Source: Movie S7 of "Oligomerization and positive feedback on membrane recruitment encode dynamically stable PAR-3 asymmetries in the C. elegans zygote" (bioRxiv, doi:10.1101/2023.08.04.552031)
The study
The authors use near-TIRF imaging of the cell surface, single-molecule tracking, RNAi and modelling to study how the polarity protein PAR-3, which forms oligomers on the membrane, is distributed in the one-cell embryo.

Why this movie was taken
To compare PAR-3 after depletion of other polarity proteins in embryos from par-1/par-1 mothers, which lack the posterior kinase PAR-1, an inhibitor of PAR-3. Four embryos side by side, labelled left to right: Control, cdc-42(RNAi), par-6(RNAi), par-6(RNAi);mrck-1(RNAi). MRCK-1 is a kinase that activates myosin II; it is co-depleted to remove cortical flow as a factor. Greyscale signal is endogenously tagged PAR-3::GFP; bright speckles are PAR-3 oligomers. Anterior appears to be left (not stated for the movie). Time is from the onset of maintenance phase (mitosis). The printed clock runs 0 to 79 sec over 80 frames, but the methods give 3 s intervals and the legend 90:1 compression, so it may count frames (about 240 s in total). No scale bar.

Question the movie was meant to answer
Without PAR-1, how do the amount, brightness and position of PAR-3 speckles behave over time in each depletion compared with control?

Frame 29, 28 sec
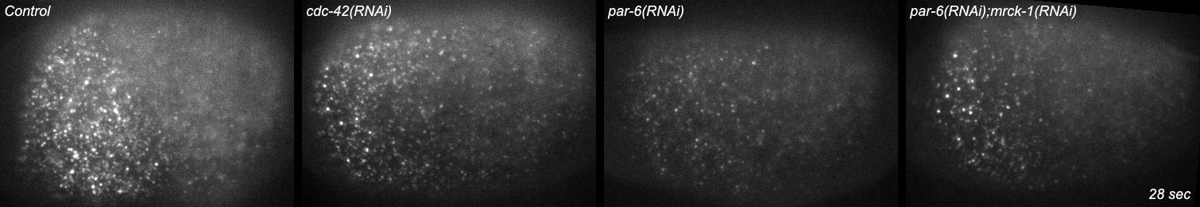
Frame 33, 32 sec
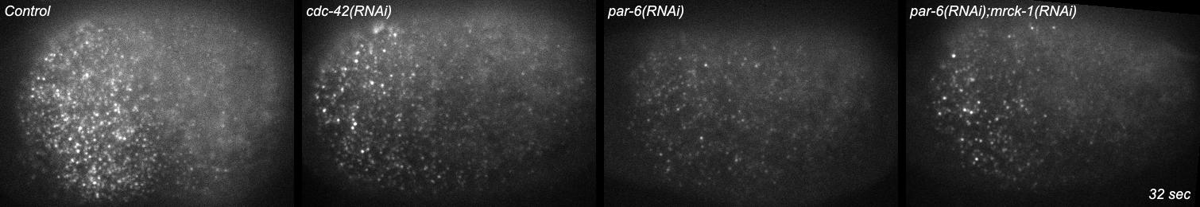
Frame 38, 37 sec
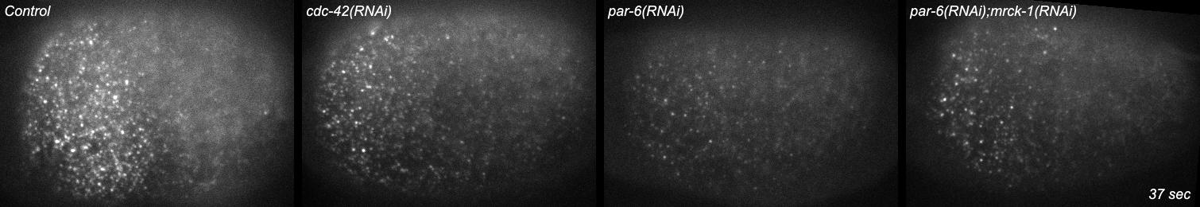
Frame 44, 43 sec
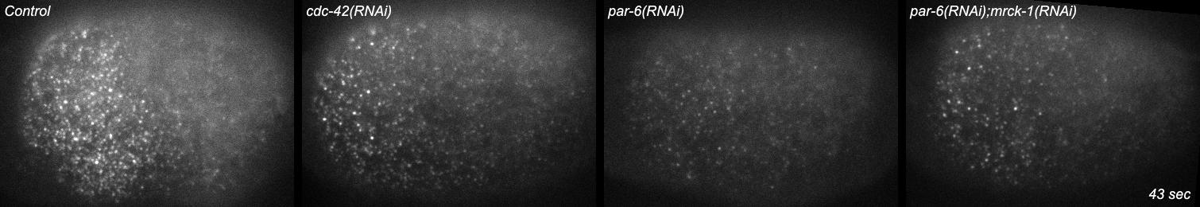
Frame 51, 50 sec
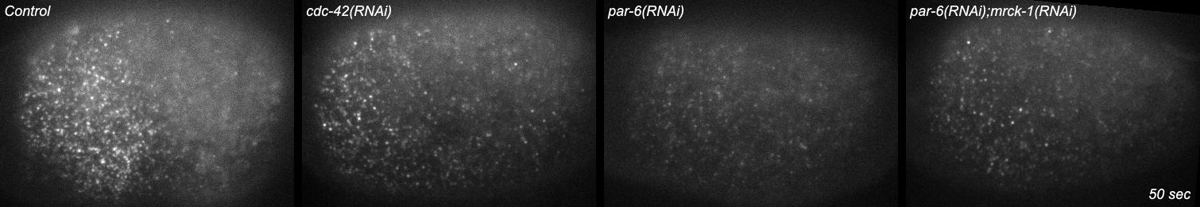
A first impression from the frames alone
Discrete PAR-3 clusters fill the cdc-42(RNAi) posterior without a visible stream from the cap, while the control posterior stays nearly empty. Seen: speckles become more numerous behind mid-cell from about frame 29 and reach nearly to the posterior pole by frame 80. There is little movement along the axis, and the brightest clusters stay anterior. The control also lacks PAR-1, yet its posterior gains only scattered faint speckles. Inference: cytoplasmic PAR-3 probably nucleates or grows oligomers locally, and a CDC-42-dependent activity normally makes the posterior unfavourable for this or favours growth in the anterior. The asymmetry erodes while total cluster number rises, so this is a loss of spatial restriction, not of PAR-3 oligomers. Fast-diffusing small oligomers spreading from the cap remain an alternative.

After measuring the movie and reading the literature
Without CDC-42, PAR-3 clusters fill the posterior
In one filmed worm embryo lacking PAR-1 and depleted of CDC-42, PAR-3 clusters built up over the rear of the cell during mitosis more than in one control; the effect is real, but the authors already report, plot and model it.

PAR-3 normally sits at the anterior of the worm zygote. PAR-1 clears it from the rear, yet PAR-3 stays anterior even without PAR-1. The question is whether CDC-42 keeps the rear clear in that situation.

Two tests limit the claim. Where the new clusters come from cannot be tested without photoconversion, and the claim of no stream from the cap came out partly wrong: the cdc-42(RNAi) pattern drifts posteriorly by about 10-15% of visible length over the movie, while the control drifts anteriorly. No second embryo of this genotype is available in the movies opened.

What is seen, in one embryo against one control, is a real build-up. Posterior clusters go from 11 to 44, against 15 to 30 in the control, and the posterior/anterior signal ratio reaches 0.30 against 0.10. All five detection rules give the larger absolute gain in cdc-42(RNAi), but the control also rises two- to threefold, and one rule based on local contrast gives the same threefold rise in both. So 'nearly empty' is fair as a comparison of levels, not as absence of change. Most filling comes after frame 57. Neither par-6 embryo fills. In Movie S6 one cdc-42(RNAi) embryo that has PAR-1 does not fill, and in Movie S1 one par-1 mutant embryo gains few clusters until late.

The best explanation is local binding and assembly from the cytoplasm, with flow helping near mid-cell. The drift is too small to reach the pole, and par-6(RNAi), with larger drift, does not fill, although its clusters are dissolving too. The paper's single-molecule data support a recruitment change: the anterior bias of recruitment falls. They also contain something less tidy: in Fig. S6 the anterior/posterior ratio of effective release falls as well, so longer retention in the rear may contribute. The authors stress that disassembly and the fast-release ratio do not change significantly. Their text describes increased basal recruitment but a parameter 'reduced to 50%'. An activity of CDC-42 specific to the posterior, as the first reader suggested, is not shown; the authors propose a general effect on basal recruitment.

Novelty is absent. The paper cites this movie for 'a pronounced increase in posterior PAR-3 density', shows what appears to be this embryo with its kymograph, and plots the rise over six embryos against ten controls. It then measures recruitment and release and simulates the outcome. Earlier work showed PAR-6 and PKC-3 asymmetry fading in cdc-42(RNAi) in the same phase. What remains, a modest drift and a dip and recovery in total cluster signal, comes from one display-scaled embryo and is minor.

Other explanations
1. Bulk transport by flow. For: drift with confidence intervals excluding zero in the first and last thirds, opposite flow in the control, slanted streaks in the Fig. 7C kymograph. Against: displacement is too small to reach the pole; par-6 and par-6;mrck-1 drift more (posterior net 38% and 27%) and do not fill. About 15% as main cause; a likely contributor near mid-cell.
2. Longer retention in the posterior rather than more recruitment. For: Fig. S6N,P. Against: disassembly and fast-release ratio not significantly changed. About 8% as main cause; may act with recruitment.
3. Diffusion of small oligomers from the cap. For: graded axial profile. Against: monomer D about 0.1 um2/s with off-rate about 3 per s gives well under 1 um per binding event (inference). About 3%.
4. Timing: par-1/par-1 embryos also gain posterior clusters late. For: S1 and the control here. Against: mean posterior signal in Fig. 7D is higher at all matched times and rises from the start. About 3%.
5. Focus, haze or scaling. For: early background rise in cdc-42. Against: spike-in, flat late background, five thresholds agree in direction. About 1%.

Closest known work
Nearest, opened by keyword: PMC11383301, the PMC copy of this preprint: same result, same movie; nothing material is left as new.
PMC5563072 (Rodriguez 2017; opened by keyword): in cdc-42(RNAi), PKC-3 and PAR-6 segregate anteriorly, then become weaker and more uniform in maintenance; par-1 or par-2 depletion does not rescue PAR-6. Same: CDC-42 needed in maintenance. Differs: PAR-6/PKC-3 readout, no posterior gain of PAR-3 clusters in the passages read.
Sailer 2015 (not found by search, not opened; a lead through citations): the source paper credits it with PAR-3 asymmetry persisting in par-1/chin-1 loss. Differs: no CDC-42 loss there.
PMC10238861 and PMC7565983 (not opened, abstracts seen): PAR-3 and flow coupling; a CDC-42/PAR model. Neither abstract as shown reports this.

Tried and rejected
- My earlier statement that total spot signal 'barely changed' was too simple: it dips from 44.0k to 34.2k and recovers.
- Low-threshold density brings control and cdc-42 closer because of haze; replaced by higher and noise-scaled thresholds.
- Adaptive 5-sigma threshold weakened the contrast; repeating it with noise fixed from frames 1-10 restored it.
- Local-contrast threshold gives equal fold rises in control and cdc-42, about 3x: kept as evidence against a strong fold claim.
- Track linking: 7-35 posterior tracks per third in cdc-42 and zero mid-cell crossings even in par-6, so it cannot exclude transport; cross-correlation used instead.
- Stage drift rejected for cdc-42 by fixed outline.

